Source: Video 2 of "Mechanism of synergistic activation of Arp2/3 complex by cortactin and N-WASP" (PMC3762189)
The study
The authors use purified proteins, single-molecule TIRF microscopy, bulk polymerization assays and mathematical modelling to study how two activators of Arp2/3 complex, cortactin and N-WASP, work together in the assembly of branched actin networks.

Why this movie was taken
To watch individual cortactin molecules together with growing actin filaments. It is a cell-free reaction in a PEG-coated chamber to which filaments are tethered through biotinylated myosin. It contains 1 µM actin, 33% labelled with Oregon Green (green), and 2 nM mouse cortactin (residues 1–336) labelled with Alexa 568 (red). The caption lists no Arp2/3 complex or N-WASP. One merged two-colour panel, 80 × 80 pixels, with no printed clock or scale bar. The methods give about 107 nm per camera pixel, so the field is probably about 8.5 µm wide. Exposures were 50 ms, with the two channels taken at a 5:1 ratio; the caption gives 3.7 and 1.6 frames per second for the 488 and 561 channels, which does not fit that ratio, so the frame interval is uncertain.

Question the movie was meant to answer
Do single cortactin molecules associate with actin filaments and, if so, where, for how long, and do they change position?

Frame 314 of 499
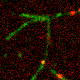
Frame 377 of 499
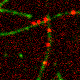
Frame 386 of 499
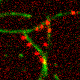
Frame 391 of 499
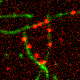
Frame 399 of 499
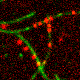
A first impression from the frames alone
Burst of cortactin landings on several filaments at once. Frames: from about 242 to 328 the actin near the crossing is almost bare. At 342 spots are present at the crossing, on the upper vertical filament and at two places on the short filament; by 356 there are several more on the projecting filament and the arm beside the crossing. The notes consider local cooperativity on one filament, but the increase spans filaments. Inference: a transient rise in local cortactin, delivery by a clump or passing filament, hand-off when the short filament touched the crossing near 314, or chance could all explain it.

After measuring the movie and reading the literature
Seven cortactin molecules land within five seconds
Seven of the 23 cortactin landings that we counted in the movie fell within about five seconds on several neighbouring actin filaments; the event is really in the pixels, but it is only marginally denser than random landing would give and does not stand out in the paper's other movies.

What speaks against a special event comes first. No test that allows for choosing the densest window gives better than p = 0.016, several give none, and a replicate without Arp2/3 complex is not available.

The event itself is there. Seven of 23 curated landings fall in 25 of 499 frames. At frame 332 cortactin appears on the upper vertical filament and at the end of a short drifting filament; a second spot shows on the short filament at 337; then the crossing (342), two sites on the projecting filament (343, 345) and the arm beside the crossing (354) are occupied. The fixed sites jump from noise to full brightness and stay bound for tens of frames. Red background away from actin is flat and the actin was visible beforehand, so illumination and focus are unlikely causes.

Per length of actin the rate is 6-9 times that before or after. Corrected for looking everywhere, p is 0.016-0.20 by window; 0.07-0.33 if five to fifteen landings elsewhere were missed; 0.25 without the short filament, which had brief spots earlier (302-307, 321, 323). Part of the rise after 380 is a filament drifting in with cortactin already on it.

No mechanism is shown. No clump arrives. The short filament touched the crossing near 308-320 without lasting landings following for over ten frames, and carried no visible cortactin just before 332. Three landings within about 1.2 µm in four frames hint at local cooperativity, but close pairs in the curated list are not in excess when times are permuted (3 against 1.4, p 0.14); against length-weighted random landing some settings reach p 0.007-0.046, which counts against my reading. Video 4 shows no pair excess in 331 landings; the test detects five injected triplets but not two, and one of its four quarters has a nominal burst (p 0.03-0.06). Videos 3 and 5 show none, with little power.

Figure 6A shows this field in a wider crop just after the first landings; a filament outside the movie gains spots from 120 to 141 s, so a modest field-wide rise remains open. The text parts read give one off rate and no arrival analysis.

I read this as ordinary random binding in a small sample, about 72% likely (inferred). Landing times over the full camera field would settle it.

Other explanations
1. Temporary or slow rise in landing over the field: about 15%. For: several filaments involved; in Fig. 6A a filament outside the movie shows about 1, 2, 4, 5 spots from 120 to 141 s. Against: background flat, but this is a weak test because the authors subtracted a rolling-ball background; the outside filament also moves and more of it comes into view; whole-field pairs p 0.03-0.19 only.
2. Local cooperativity or hand-off between touching filaments: about 7%. For: landings at 342, 343 and 345 lie within about 1.2 µm; a short-filament spot vanishes at 345 as the spot at 39,25 appears. Against: contact at 308-320 was followed by no lasting landing for over ten frames; no cortactin visible on the short filament at 329-331; curated pairs within 12 px and 5 frames 3 against 1.4 expected, p 0.14.
3. Clump delivery: about 2%. No bright aggregate is seen arriving or splitting.
4. Focus, laser or filament dipping into the illuminated layer: about 4%. Against: sharp lasting steps, and green at these sites was visible before as after (67-83 before, 71-86 after, apart from 117 at frame 311 during filament contact).

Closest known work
PMC3762189 (source; opened): the nearest. Same field, same molecules, binding fitted with one off rate; arrival times not analysed. What is left as new is only a marginal, unreplicated cluster of arrivals.
PMC11102864 (opened in passages): cortactin at Arp2/3 branches by cryo-EM and debranching; the searched passages held nothing on bursts of filament-side landing.
PMC4443854 (opened in passages): cofilin accumulates in patches that brighten gradually, read as cooperative; here separate spots appear in single steps, with a different protein.
PMC11506546 and PMC6287813 (search abstracts only): tropomyosin clusters on single filaments, a protein with end-to-end contacts.
PMC6057921 (abstract only): Abp1 binds filament sides for under a second; no burst in the abstract.

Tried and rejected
Laser or background step: none. Repeated or spliced frames: red never repeats. Actin hidden before the burst: no. Clump: none seen. Hand-off from the contact near 314: no donor visible at 329-331. The pair-clustering signal first found with the automatic list (p about 0.02) did not survive curation under time permutation (p 0.06-0.49). Matching Fig. 6A to frames was by eye only. The curated list rests on my judgement of which tracks were relabelled or carried in.

